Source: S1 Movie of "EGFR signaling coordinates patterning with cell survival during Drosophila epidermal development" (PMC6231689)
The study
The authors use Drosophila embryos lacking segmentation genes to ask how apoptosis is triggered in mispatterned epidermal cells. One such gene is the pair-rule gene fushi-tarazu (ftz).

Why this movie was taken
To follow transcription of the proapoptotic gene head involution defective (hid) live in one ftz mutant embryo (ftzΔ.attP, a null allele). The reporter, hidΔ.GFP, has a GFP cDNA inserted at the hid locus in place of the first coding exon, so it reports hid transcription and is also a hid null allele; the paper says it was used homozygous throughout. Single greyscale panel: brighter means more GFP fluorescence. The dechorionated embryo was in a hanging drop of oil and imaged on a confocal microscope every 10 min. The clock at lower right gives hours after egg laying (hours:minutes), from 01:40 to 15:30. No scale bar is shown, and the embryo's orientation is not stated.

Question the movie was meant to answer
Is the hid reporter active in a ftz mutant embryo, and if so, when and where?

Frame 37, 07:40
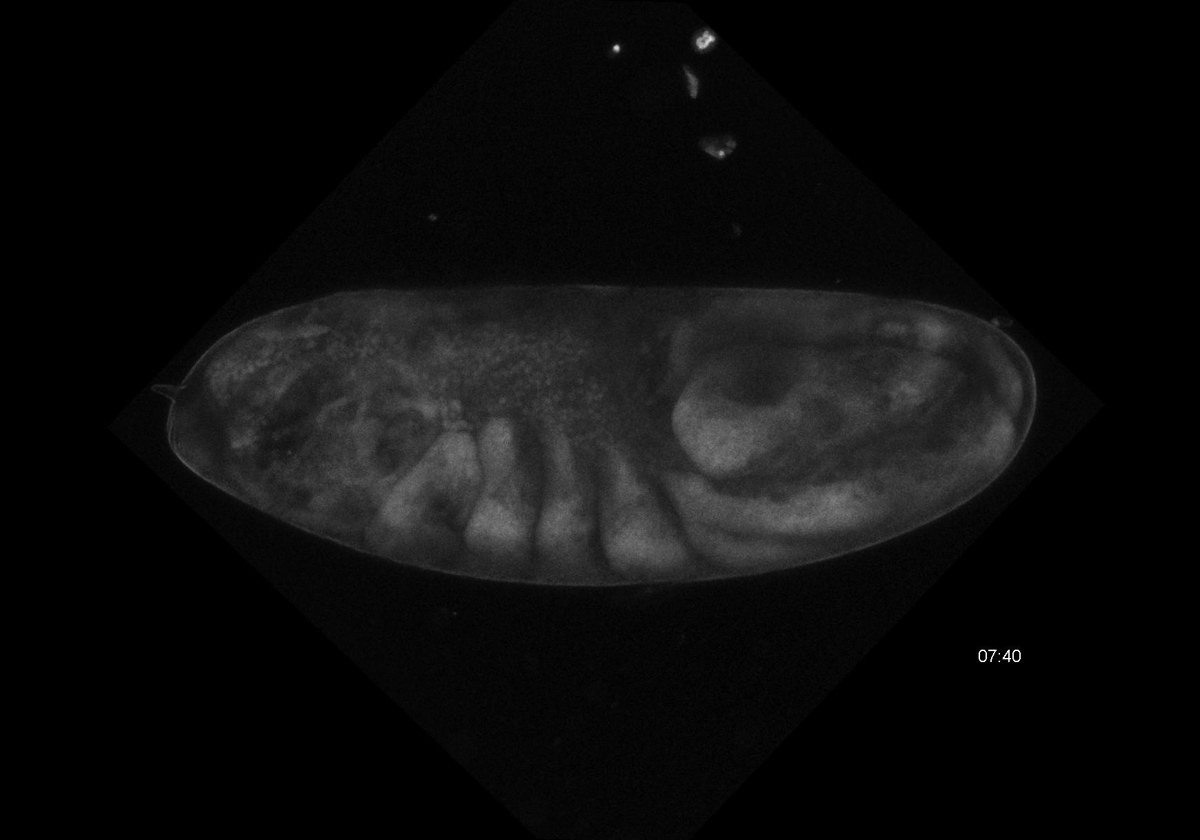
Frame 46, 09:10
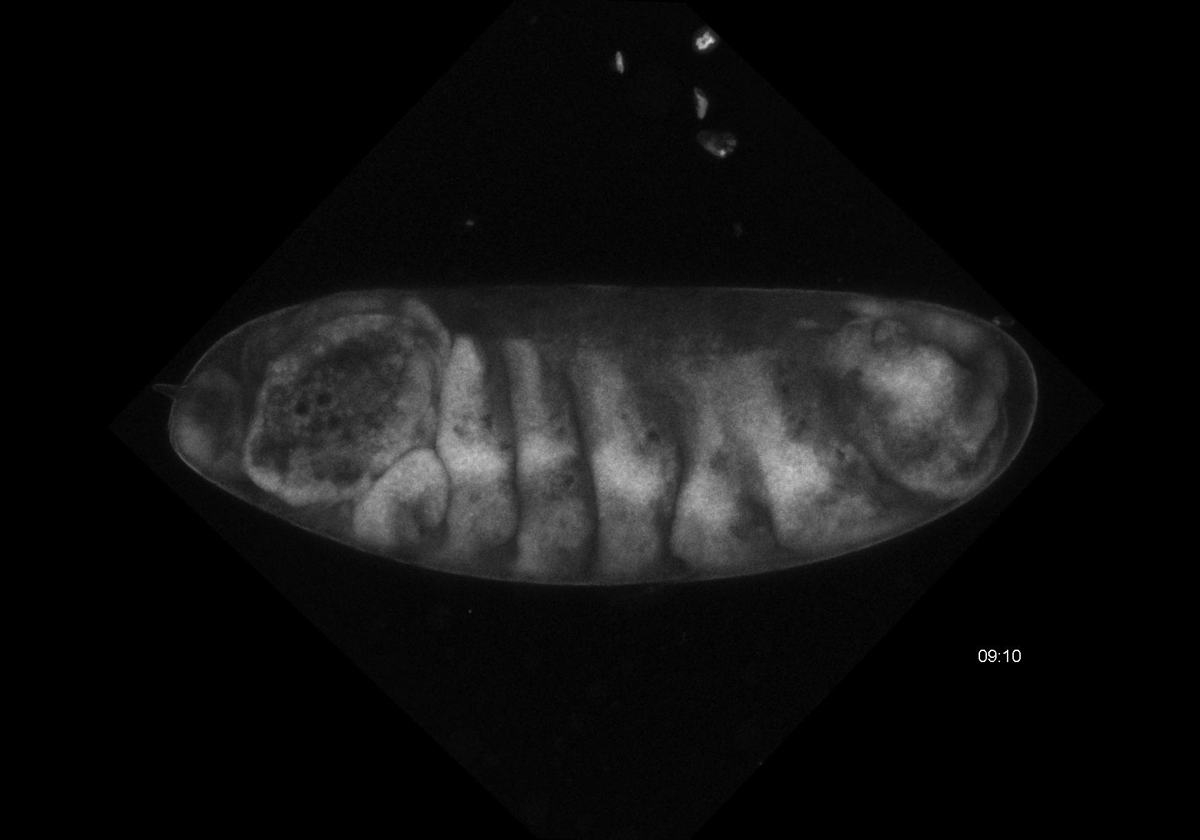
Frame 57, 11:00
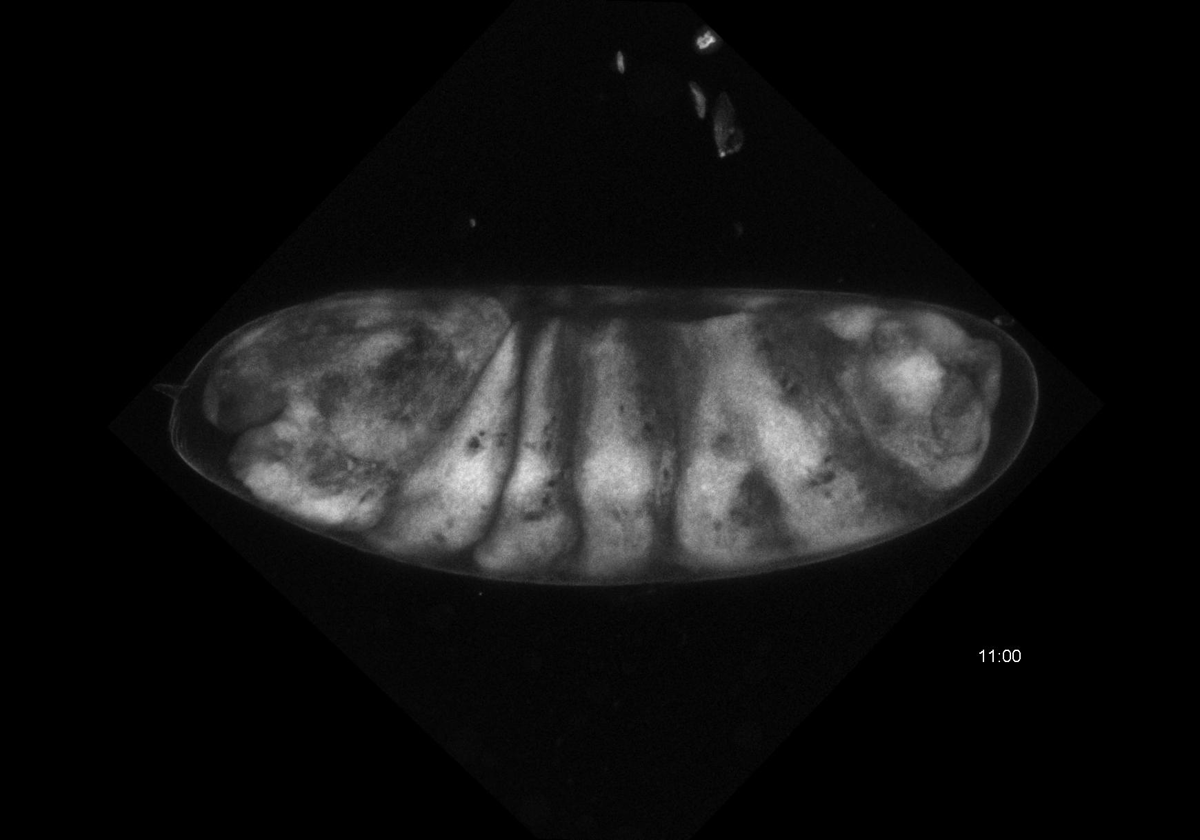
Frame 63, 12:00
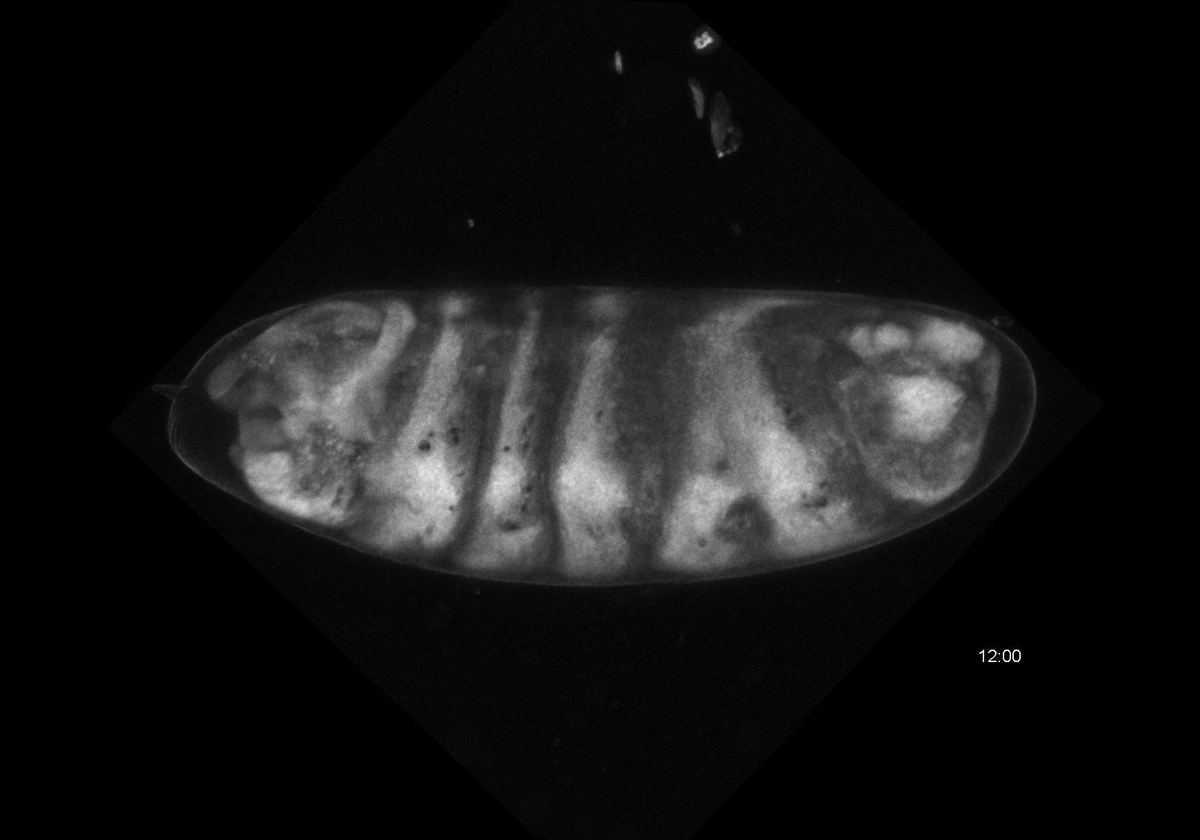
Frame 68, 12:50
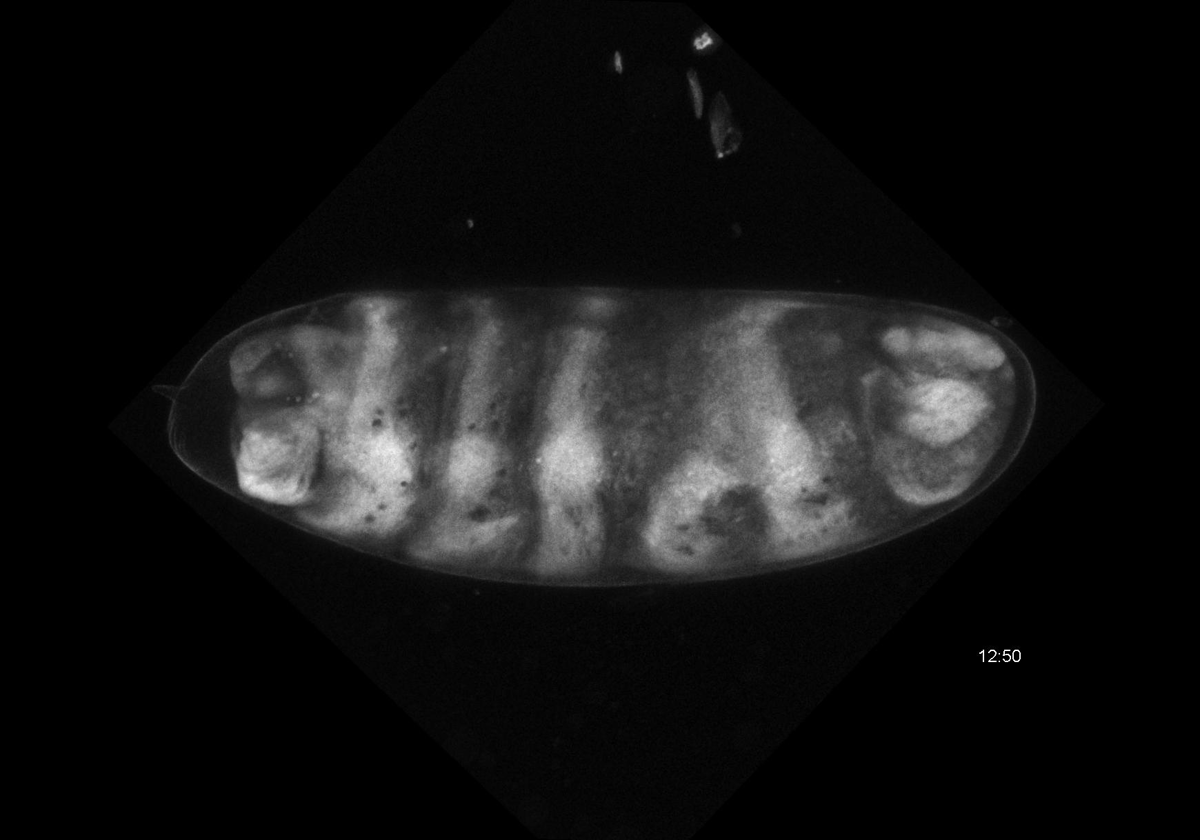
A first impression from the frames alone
Both ends of the segment array form the same motif: two hid-positive arms joined dorsally around a hid-low ventral core. Seen: by 06:40 to 07:50 the gnathal reporter forms an arch, with two arms meeting dorsally over a dim ventral notch. From about 08:20 the last two trunk bands form a similar arch, and by 12:20 to 15:30 it encloses a sharply dark ventral patch. The three bands between them are simple strips. The notes describe the rear fork but do not link it to the gnathal arch. Known: pair-rule loss fuses or deletes alternate segment units. Inference: some neighbouring units may be incompletely fused, with dorsal cells sharing a hid-inducing state and a ventral island keeping a patterned, hid-low identity. Folding of the gnathal lobe could produce a superficially similar shape.

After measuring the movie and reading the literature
Two rear death-gene bands merge on the flank
In one filmed fly embryo lacking the segmentation gene ftz, the last two stripes of death-gene activity run together on the flank but stay apart near the belly, possibly because the segment border between them survived only in part; the similar arch behind the head may be ordinary lobe anatomy.

The test that would settle the cause cannot be run here: the movie has no Engrailed, dpERK or membrane channel, and the one ftz embryo shown with both GFP and Engrailed (Fig 1H) has neither a joined band nor a broken stripe. What follows separates what is seen from what is inferred.

Seen. ftz mutants lose alternate Engrailed stripes, and hid rises in broad bands between those that remain. In this one embryo the last two trunk bands join on the flank. The valley between them is 0.80-1.04 of the dimmer band high up and 0.34-0.51 ventrally in 8 of 8 sampled frames from 09:50 to 15:30. The three gaps farther forward stay at 0.27-0.71 at every height. The gnathal lobe has a similar arch at 07:30-08:10, then its core becomes shallow and the lobe is remodelled. Saturation and repeated frames are not the cause. Some measurements blur the motif: at frames 50 and 53 the rear core is not open at the most ventral level measured, early values scatter, and the second trunk band becomes irregular late.

No other movie exists. In stills, both arches recur in Fig 2F' but not in Fig 1H, so 2 of 3 hid.GFP ftz embryos have them.

Inferred, rear. A partly kept Engrailed stripe would explain the fork: no stripe, no ligand, hid on. Fig 4D shows a posterior stripe reduced to a ventral patch with rho-1 beside it, and S3C a stripe broken with dying cells in the break. Against this, among nine fixed ftz embryos I count only 2 clear breaks, 3 unclear and 4 continuous, and S3C keeps a dorsal piece. So the first reader's patterned ventral island is plausible for the rear, about 60%, not shown. A lasting fold or a sense-organ cluster remains possible.

Inferred, front. A control embryo with normal ftz already has a faint arch with a dim core in a gnathal lobe (Fig 2E'), and lobes in tll and hh mutants have dark, dpERK-rich centres. A second control, Fig 1G, has no evident arch. Ordinary lobe structure made brighter is more likely than a motif shared with the rear, but the shared cause is not excluded.

The paper pictures these features without comment. The nearest other paper, PMC12752513, reports partial posterior fusions with matching engrailed defects in weaker ftz alleles, but in ftz-dependent stripes. Older work was out of reach, and S4-S7 were not opened. What is left is modest: a measured, variable exception to the regular band pattern, probably covered by the paper's own EGFR rule.

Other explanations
1. One shared cause at both ends, incomplete fusion of neighbouring units (first reader), about 15%. For: both arches occur together in 2 of 2 embryos that show either. Against: an arch occurs in one control gnathal lobe, and no broken Engrailed stripe was seen inside a gnathal lobe. Not excluded: no gnathal Engrailed or Wingless data beside GFP.
2. Rear core is a fold or out-of-focus tissue, about 15%. For: no membrane marker, curved ventral surface, narrow groove at frames 40-44. Against: a broad textured patch by frames 53-84, lasting 5 h 40 min. Optical sections are needed and cannot be made from this file.
3. Rear core is a sense-organ or tracheal cluster with local EGFR activity, about 15%. For: small dark dpERK-linked holes elsewhere (Fig 3B'') and a dpERK ring near the core in Fig 2F. Against: the core is much larger and this does not explain joining on the flank.
4. Individual variation or mounting distortion alone, about 10%. For: Fig 1H lacks the join. Against: Fig 2F' is fixed and unmounted in oil but has the same layout.
Rivals can overlap.

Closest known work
Nearest: PMC6231689 (source, opened). Same reporter and genotype; pictures the arches (2F') and broken stripes (4D, S3C) without comment and supplies the EGFR-hid mechanism.
Nearest elsewhere: PMC12752513 (opened, passages). ftz enhancer deletions give partial or complete A4/A5 fusion with weak en stripe 10. Same: partial posterior fusion with a matching en defect. Differs: weaker alleles, ftz-dependent stripes, no hid, no flank-versus-belly detail.
PMC8527495 (opened, passages): partial or complete A3, sometimes A5, belt loss in an ftz element deletion; no hid.
PMC5633203 (opened, passages): pair-rule network model; returned passages had nothing on incomplete retained stripes in ftz nulls.
PMC2709299: tried, not in the open collection. Classic 1980s ftz/Engrailed papers were out of reach and may already report broken retained stripes.
Left as new: only the described and measured flank-only joining of the last two hid bands in one live embryo, and its proposed link to a partly kept border.

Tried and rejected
Shared motif at both ends: judged less likely, not excluded (control arch in 1 of 2). Saturation, repeated frames and brief focus loss: checked, not the cause; a lasting fold is not excluded. Fixed-window contrast at frame 32 (gnathal) and 42-44 (rear): unreliable, not relied on. dpERK and Engrailed in figures could only be judged by eye because figures are not on disk for scripts. Searches found no open paper naming an incomplete retained posterior Engrailed stripe in ftz nulls.

